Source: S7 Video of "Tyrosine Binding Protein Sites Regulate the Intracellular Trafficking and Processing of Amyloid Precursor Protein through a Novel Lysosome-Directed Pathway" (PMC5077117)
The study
The authors use live confocal imaging of SN56 cells (a mouse septal neuron x neuroblastoma hybrid line, differentiated with dibutyryl cAMP) to follow APP from the Golgi to other compartments, and test the roles of motifs in its cytoplasmic tail and of protein kinase C.

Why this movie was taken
It is the drug-treated case, with 500 nM DCP-LA, an activator of PKCε, given for one hour before imaging. The cell expresses βAPP-paGFP (green; a shortened APP with photo-activatable GFP, dim until hit by 405 nm light), LAMP1-mRFP (red, lysosomes) and GalT-CFP (blue, Golgi). Single panel. White circles mark the initial photo-activation spots on the Golgi. While the label reads 'Photoactivating', activation alternates with imaging for 15 min; then, under 'No Photoactivation', the cell is only imaged. Images about every 30 s; no clock printed, total length not stated. Scale bar 5 µm.

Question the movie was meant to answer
In a DCP-LA-treated cell, where does APP activated in the Golgi go over time, and how does its position relate to the lysosome marker?

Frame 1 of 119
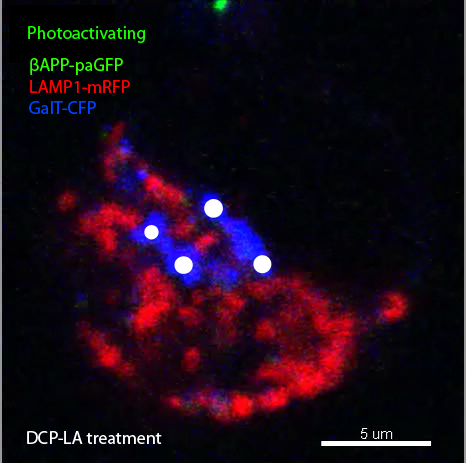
This neuron-like SN56 cell is poised just before its Golgi cargo becomes visible. APP is a membrane protein that is glycosylated as it crosses the Golgi, then sorted at the trans-Golgi network into carriers. In other work, some carriers go to the plasma membrane, where α-secretase can shed APP, and others go to endosomes and lysosomes, either directly or after re-internalization; the acidic endolysosomal route favours Aβ production. PKC activation is known to promote α-cleavage, so DCP-LA, which activates PKCε, might shift this balance.

The GalT-marked Golgi lies to one side of the cell body as two elongated segments joined by a fainter patch, probably one folded ribbon cut by the optical section. LAMP1 marks abundant lysosomes and late endosomes, some as separate puncta, many crowded along the cell's margin and close beside the Golgi. The two markers are largely separate, so APP leaving one for the other should be detectable, although closely apposed organelles could mimic overlap.

The activation spots sit on the Golgi, but almost no βAPP-paGFP signal appears in the cell: its APP is still mostly unactivated. The one bright spot lies well outside this cell body and cannot be assigned to Golgi export. This near-dark start makes later signal traceable largely to Golgi-activated APP.

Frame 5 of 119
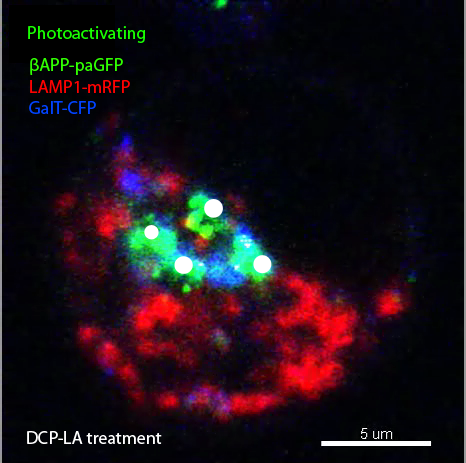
The Golgi now holds a visible pool of APP, and some of it may already be moving into post-Golgi membranes. βAPP-paGFP lights up beside all four activation sites within one image. This is photochemistry revealing resident cargo, not new APP arriving. Over roughly two minutes the signal fills more of the GalT-marked segments, probably through repeated activation plus lateral diffusion of APP in continuous Golgi membranes.

Near the uppermost site, APP breaks into rounded lobes with little GalT, as expected of trans-Golgi network or budding carriers, and a small APP punctum sits just outside the Golgi below. A LAMP1 punctum between the Golgi segments begins to overlap APP, and a second contact appears at the edge of the lobes. This could be early direct delivery to lysosomes, but close apposition would look the same. Most peripheral LAMP1 compartments still lack APP. The abrupt last-step rearrangement of both Golgi and lysosomes suggests a focal shift, so the lobes and punctum may partly reflect a new optical plane.

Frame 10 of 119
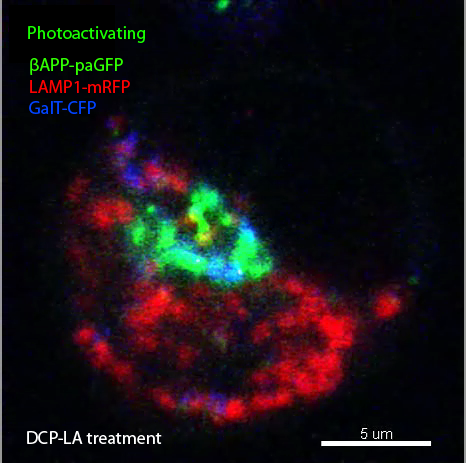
The Golgi is still being loaded with visible APP, and export over these two and a half minutes or so looks modest. With the spot markers gone, βAPP-paGFP can be seen to outweigh GalT in both Golgi segments, which fits repeated activation outpacing exit, although CFP bleaching by 405 nm light could add to the shift. The GalT-rich bridge between the segments stays comparatively poor in APP, so lateral spread along the ribbon is slower or less complete than I suggested earlier.

The GalT-poor APP lobes persist while changing shape, which favours a real trans-Golgi or post-Golgi compartment. Two LAMP1 structures touching them now overlap APP, the lower one more clearly than before. Lasting overlap strengthens the case for early delivery to nearby lysosomes, but tight apposition is not excluded. The APP punctum below the Golgi is gone by the third image, having moved, fused or left focus. Peripheral lysosomes shift but gain no sustained APP.

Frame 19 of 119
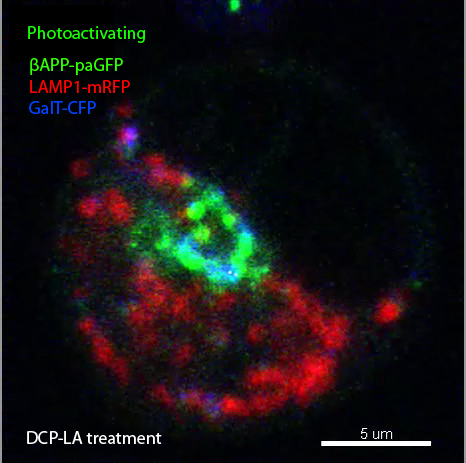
Golgi-activated APP is now concentrating in compact post-Golgi compartments while the Golgi itself stops gaining signal. Over about four and a half minutes, the GalT-poor lobes resolve into separate rounded bodies between the Golgi segments, and APP in the segments narrows although activation continues. Exit may therefore be catching up with activation, but a shrinking supply of unactivated APP, bleaching or slight focal drift could also contribute.

The lower LAMP1-positive body progressively gains βAPP-paGFP relative to LAMP1 while staying a discrete structure. That favours continuing APP delivery into a late endosome or lysosome over chance apposition, though neither fusion nor a carrier arriving is resolved. A new small overlap also appears where the nearby LAMP1 row meets the APP lobes.

Most peripheral lysosomes still lack clear APP, so delivery to lysosomes remains local. Meanwhile the cell's outer rim becomes APP-positive: its βAPP-paGFP signal about doubles while GalT there stays constant, so this is APP and not spill-over from the Golgi marker. It may be APP arriving at the plasma membrane, or APP already in surface or peripheral ER membrane that is activated by scattered light.

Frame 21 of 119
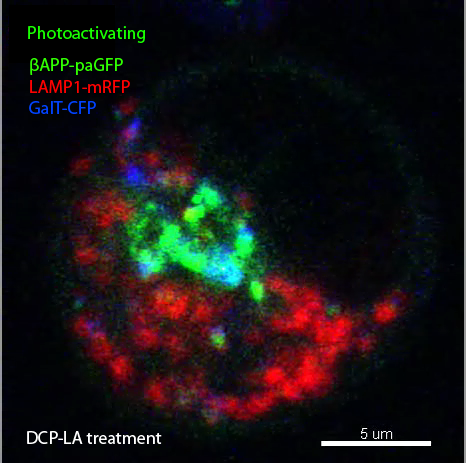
The cell has APP in discrete compartments beyond the Golgi, but the abrupt change in the last image is mostly a different optical plane rather than a burst of export. Little moves in the first half-minute, when the lower LAMP1-positive body gains a little more APP. Golgi, lysosomes and the unrelated spot outside the cell then all change together, and that body nearly vanishes, so its loss cannot be read as APP degradation or onward transport.

The new plane shows a compact, GalT-poor APP body beside the Golgi, near the lysosome cluster but not clearly overlapping LAMP1, probably a post-Golgi carrier or endosome. A smaller APP punctum with some GalT lies among the lysosomes, where a fainter one was already present, so it may be a Golgi fragment. The upper APP body still overlaps LAMP1 on one side, which supports local delivery. Most lysosomes remain APP-poor. The cell rim still carries its weak APP signal, so that signal does not depend on one plane, but how the APP got there is not seen.

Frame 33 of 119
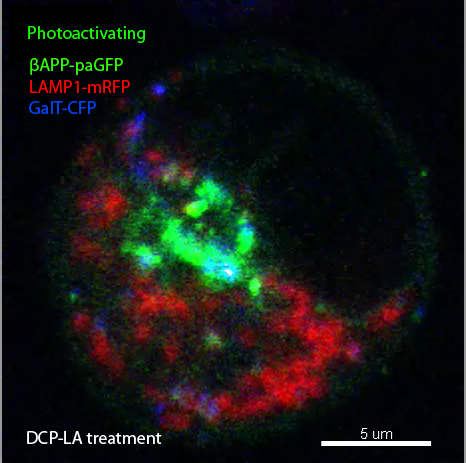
The Golgi keeps a large activated APP pool over about six minutes, and export looks gradual rather than like a burst. βAPP-paGFP stays strong in the GalT-marked segment while activation continues, so exit and new activation may roughly balance.

The compact APP body beside the Golgi jumps about 0.6 µm away for a single image, clear of the Golgi, then returns and stays put against the lysosome cluster with little LAMP1. A leash-like excursion of this kind weakens my suggestion of a free post-Golgi carrier; a tethered endosome or trans-Golgi extension is likelier. The small APP punctum with GalT fades in place without visibly fusing with a lysosome, perhaps by drifting out of focus.

The LAMP1 row next to the upper APP body steadily gains APP in discrete patches, while the lysosomes crowded at the cell margin stay almost APP-free. Local transfer is plausible, but the same patches carry some GalT, so a Golgi edge lying against them is not excluded. The upper APP body also remains partly LAMP1-positive.

The cell rim brightens further, by roughly three-quarters, in APP but much less in GalT, and a faint haze spreads through the cytoplasm while the nuclear interior stays dark. The activated APP there is therefore largely membrane-bound or excluded from the nucleus, as expected of plasma membrane and ER. It may have been exported, or activated in place by stray light. The lone rim punctum in the last image has no visible history.

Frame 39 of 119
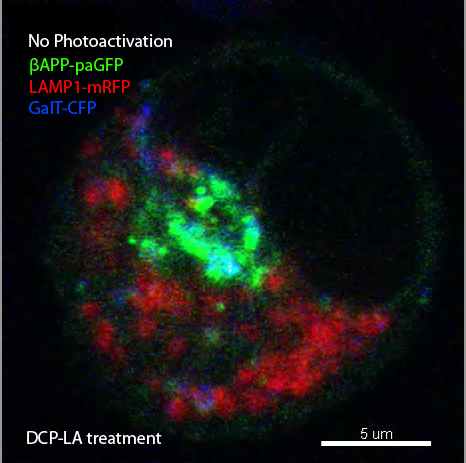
The experiment has switched from loading to chase, so any APP leaving the Golgi is no longer replaced by new activation. In roughly the first two minutes without activation, the GalT-marked segments keep most of their βAPP-paGFP. Exit is therefore not draining this pool within a couple of minutes, and the earlier steady signal did not depend entirely on continued activation.

A small APP punctum with little GalT or LAMP1 appears between the Golgi and the lysosomes as the chase begins, then stays nearly still. It could be a post-Golgi carrier or endosome, but its departure from the Golgi is not seen. The compact APP body beside the Golgi stays rounded until the last image, when it becomes irregular and seems to join the Golgi signal; this fits a trans-Golgi extension, though one image cannot exclude overlap. A LAMP1 structure now abuts it without clear mixing.

The upper APP body touches LAMP1 along one edge, but most lysosomes remain APP-poor. APP now outlines the whole cell and a fold of the nuclear envelope. The rim stops brightening as activation stops. A surface fed only from the still-full Golgi might be expected to keep gaining, so part of this signal is probably APP in ER or surface membrane activated in place by scattered light; surface arrival balanced by internalization or shedding would look similar.

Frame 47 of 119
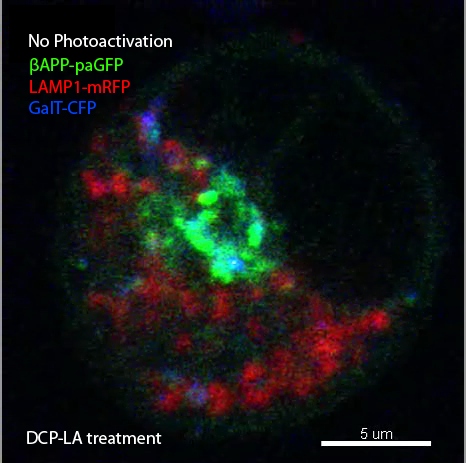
About six minutes into the chase, the Golgi still holds most of its activated APP, and what leaves seems to go in small units to nearby compartments. βAPP-paGFP remains strong in the GalT-marked segments, though the lobes nearest the upper lysosome row grow dimmer and more diffuse.

The small APP punctum on the upper body separates slightly, then is lost as APP strengthens at the end of the neighbouring LAMP1 row about half a micrometre away. Overlap there lasts to the end of the interval, so a short transfer is plausible, but some mixing was already present and no fusion is resolved. In contrast, the LAMP1 that capped one side of the upper APP body shrinks and moves off its edge, which fits a lysosome docked beside it better than one filling with its APP. The APP cluster on the Golgi's outer side briefly mixes with LAMP1, then fades, perhaps as it leaves focus.

A bud-like APP spot appears twice beside the nucleus-facing segment, for about two images each time, so it is either a carrier that lingers for up to a minute or a Golgi protrusion moving in and out of focus. The compact body has dispersed into a fuzzy Golgi extension, which favours trans-Golgi membrane over a stable endosome. Most lysosomes remain APP-poor, and the weak APP signal at the cell rim no longer rises.

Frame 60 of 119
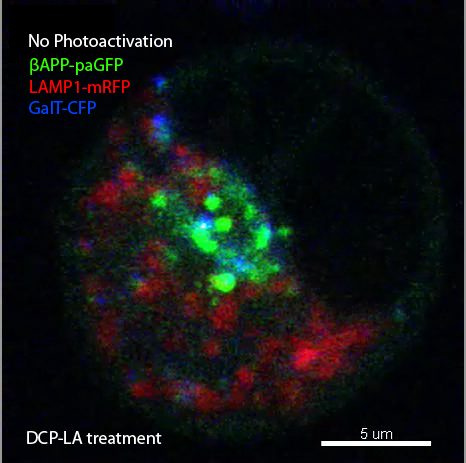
Golgi APP is sorting away from GalT-marked membrane and gathering into a few compact, rounded bodies, during about six minutes of further chase. With no new activation, these bodies must draw on APP already lit. At the Golgi's lower end, the GalT-rich patch becomes poorer in APP while the adjoining APP mass rounds up and pulls partly clear, although it keeps some GalT. This suggests cargo concentrating in trans-Golgi or early post-Golgi membrane that is not fully separated. A second body condenses inside the Golgi ring from faint signal over several images; a third appears more abruptly on the outer side, then dims, as a mobile carrier or a focal change would.

The bodies inside and outside the ring are LAMP1-poor, so they are probably endosomes or trans-Golgi domains. The lower body differs: LAMP1 covers one flank of it for about three minutes and then weakens, while a larger lysosome sits just beneath. That is close contact with a late endosome or lysosome, and brief exchange is possible, but the overlap does not grow. A tiny APP punctum also shows intermittently between the two. In the upper LAMP1 row, mixing fades and a faint, separate APP punctum is left. Most lysosomes remain APP-poor. A bud-like spot recurs beside the nucleus-facing segment, and the weak APP signal at the cell rim begins to decline.

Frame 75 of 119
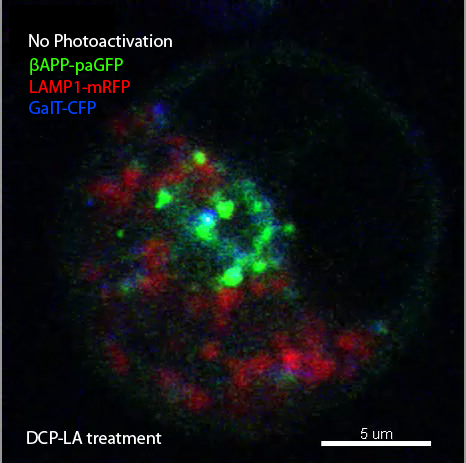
The cell is regrouping its activated APP into fewer bodies as the diffuse Golgi pool thins, over about seven and a half minutes of chase. Two rounded APP bodies inside the Golgi ring draw together and touch for several images. Then, within about a minute, one fades to a dim remnant while the other becomes roughly a quarter larger. Homotypic fusion of endosomes or trans-Golgi elements could do this, but the gain in area is less than the area lost and a remnant stays at the old site, so partial transfer, or one body leaving focus, is as likely. Along the nucleus-facing segment, hazy APP fades while small spots sharpen, consistent with continued sorting, with some bleaching possible.

In the upper LAMP1 row, faint mixed patches give way to a compact APP punctum that overlaps LAMP1 only at its edge, so delivery there remains unproven. Small APP puncta also linger just below the lower body, against a lysosome, and a second APP body condenses beside it. A small punctum appears late in the outer cytoplasm, perhaps a carrier of unseen origin. The bud-like spot vanishes for several images, then returns and stays for about the last three minutes, which favours a protrusion or docked carrier over a rapid one.

The lower body keeps its GalT and is probably still Golgi-associated. Most lysosomes remain APP-poor, and the APP signal at the rim fades slowly.

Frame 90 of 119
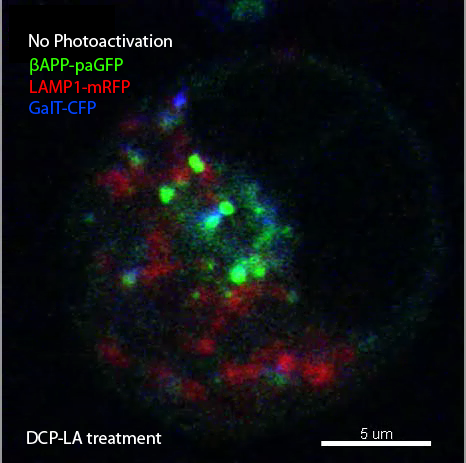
The Golgi's activated APP keeps thinning over about seven and a half more minutes of chase, and now the compact bodies shrink as well. Along the nucleus-facing segment, βAPP-paGFP fades and its small spots weaken, while GalT in the Golgi changes little, so APP may be leaving membrane that keeps the resident enzyme. The bright area of the body inside the Golgi ring also falls by about a third, so general loss of APP signal, by clearance or bleaching, adds to any sorting. That body stays single and rounds up against a GalT-rich patch, possibly tethered to the Golgi.

At the Golgi's lower end, the second APP body beside the lower body grows brighter and is joined to it by an arch of APP for a few images, as a trans-Golgi tubule would join two swellings; it then dims. The APP body at the upper LAMP1 row lengthens within the last two minutes or so into a doublet of two touching puncta, still meeting LAMP1 mainly at the edge. This favours endosomes docked among lysosomes over a lysosome filled with APP.

The small APP puncta below the Golgi persist, and by the end the one nearest the lysosome overlaps LAMP1, a candidate for delivery of a small carrier, though no fusion is resolved. The outer-cytoplasm punctum is lost. Most lysosomes remain APP-poor, and the APP signal at the rim fades further.

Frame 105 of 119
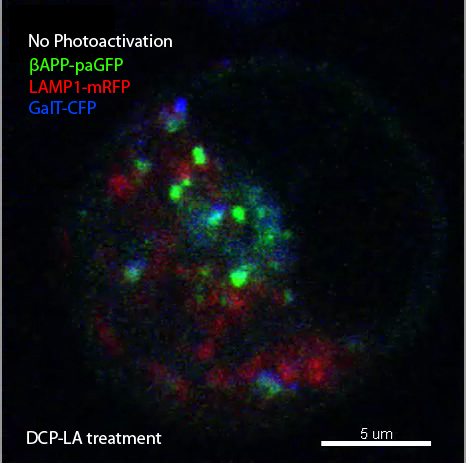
Over about seven and a half minutes of chase, the cell's APP bodies keep touching and parting while the diffuse Golgi pool drains further. Along the nucleus-facing segment GalT now stands out against weaker βAPP-paGFP, so APP is probably leaving membrane that retains the resident enzyme, though GFP bleaching may contribute.

The APP doublet at the upper LAMP1 row parts into two separate puncta within about three minutes, touches again, looks like one body for a time and ends as a doublet. Two docked endosomes or carriers that jostle without merging explain this best, and it shows that touching bodies can be mistaken for a fused one.

The ring body repeatedly meets and clears its GalT-rich patch, ending just apart, which suggests a loose tether. A small APP satellite persists beside another compact body, budding or docking. The lower body's neighbour gives the best candidate for lysosomal delivery here: over the first three to four minutes its LAMP1 signal rises to about twice its earlier level while its APP weakens, and then it is lost. APP entering a late endosome or lysosome and being cleared would look like this, but so would a lysosome sliding over a body that leaves focus. Elsewhere LAMP1 still mostly abuts APP, and its signal is dimming, so faint overlap is harder to judge.

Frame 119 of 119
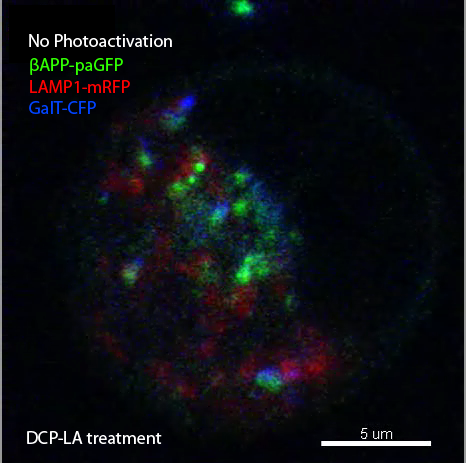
The compact APP bodies regroup over the last seven minutes or so of chase, but clear delivery to lysosomes is still not visible. The two puncta at the upper LAMP1 row part once more, then appear as one, which moves toward its neighbour and satellite within about three to four minutes. The three then persist as a chain of separate puncta, which favours docked endosomes or carriers over fusion. LAMP1 curves around the leading punctum without filling it. Because LAMP1 marks the limiting membrane of a lysosome, that could be a docked lysosome or, less likely, APP inside one, and the two cannot be told apart at this resolution.

The ring body dims as the lower body, previously compact, broadens into an APP-rich arm along the Golgi. This could be tubulation or reconnection with trans-Golgi membrane, and it supports continued Golgi association. However, the cargo outside the cell comes back into view in the same period, so a focal shift may explain part of both changes, and the dimming is not proof of APP loss.

At the end, activated APP remains mainly in the Golgi and nearby LAMP1-poor bodies, with a few mixed APP–GalT bodies farther out, including one among the lower lysosomes. Most lysosomes lack APP, and the rim keeps only a weak trace. That fits limited lysosomal delivery after PKCε activation, but this movie alone cannot attribute it to DCP-LA.

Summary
APP crosses the Golgi, is sorted at the trans-Golgi network and leaves in carriers for the surface, endosomes or lysosomes. Here, activating βAPP-paGFP in the GalT-marked Golgi lit a pool that was almost dark at the start. At about 30 s per image, the Golgi filled over the first 5 min, and by about 9 min GalT-poor lobes had resolved into rounded bodies, two of them overlapping LAMP1. Over the same period a weak APP signal rose at the cell rim and through the cytoplasm, and it stopped rising when activation ended at about 15 min. The Golgi kept most of its APP for several more minutes. From about 24 min onward its APP more than halved while its GalT fell only by about 15%; APP gathered into compact bodies that touched, parted and regrouped, and after about 37 min these bodies shrank too. This suggests that APP segregates from GalT membrane into trans-Golgi domains, endosomes or docked carriers, with slow overall clearance or bleaching on top. By the end APP remained in the Golgi region, in these bodies and in a few mixed APP–GalT bodies farther out. If images are farther apart in the chase, as a clock on a companion movie of the same length shows, the end is nearer 64 than 59 min.

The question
The movie answers this partly. Golgi-activated APP moves mainly into compact bodies in or near the Golgi, and most lysosomes never gain clear APP. Lysosomal delivery is local and brief at best: the overlap around frame 19, the upper LAMP1 row that gains APP until about frame 35 and then loses it, LAMP1 on one flank of the lower body around frames 54–58, and the small neighbour that turns LAMP1-positive and vanishes around frames 91–98. None builds into widespread colocalization, and in frame 119 the chain of puncta sits among lysosomes without clear mixing. Limited delivery is therefore the best reading. However, in untreated SN56 cells lysosomal APP is cleared quickly and γ-cleavage frees the fluorescent tail [PMC4237969], so delivered APP could be lost from view; LAMP1 dimming, lysosomes leaving the plane and focal shifts could hide more. In the companion untreated wild-type cell, Golgi APP falls by about nine-tenths during the chase, against somewhat over half here, and APP overlaps LAMP1 within the Golgi ring. That agrees with slower exit after DCP-LA, but it is one cell each, with different expression and display, so it cannot prove the cause.

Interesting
First, the cell rim becomes APP-positive during activation, about fifteen-fold above its starting trace while GalT there hardly changes, then falls by more than half. The companion untreated cell shows no such rim. PKC activation is known to increase budding of APP vesicles from the trans-Golgi network toward the surface [PMC2211485], so a shift to the plasma membrane is possible. Yet the nuclear envelope lights up too and the rise stops with the 405 nm light, so stray activation of ER and surface APP may explain much of it. I am confident of the signal and have low confidence in its route. TIRF imaging, surface labelling, blocking endocytosis and a nocodazole control would test this.

Second, mixed APP–GalT bodies stand out far from the main Golgi in frame 119, including one among the lower lysosomes. They could be Golgi fragments or carriers that took GalT along. Confidence is low to moderate, since autofluorescence is possible. A second Golgi marker, spectral imaging and cells lacking the reporters would help.

Third, the GalT ribbon, compact in frame 1, looks loose and patchy by frame 119. The Golgi may be dispersing through PKCε activity, cargo exit or 405 nm damage. I am fairly sure of the change in GalT signal but not of true dispersal, because CFP bleaching and focus contribute. Z-stacks of treated and untreated cells, with and without 405 nm light, would separate these causes.

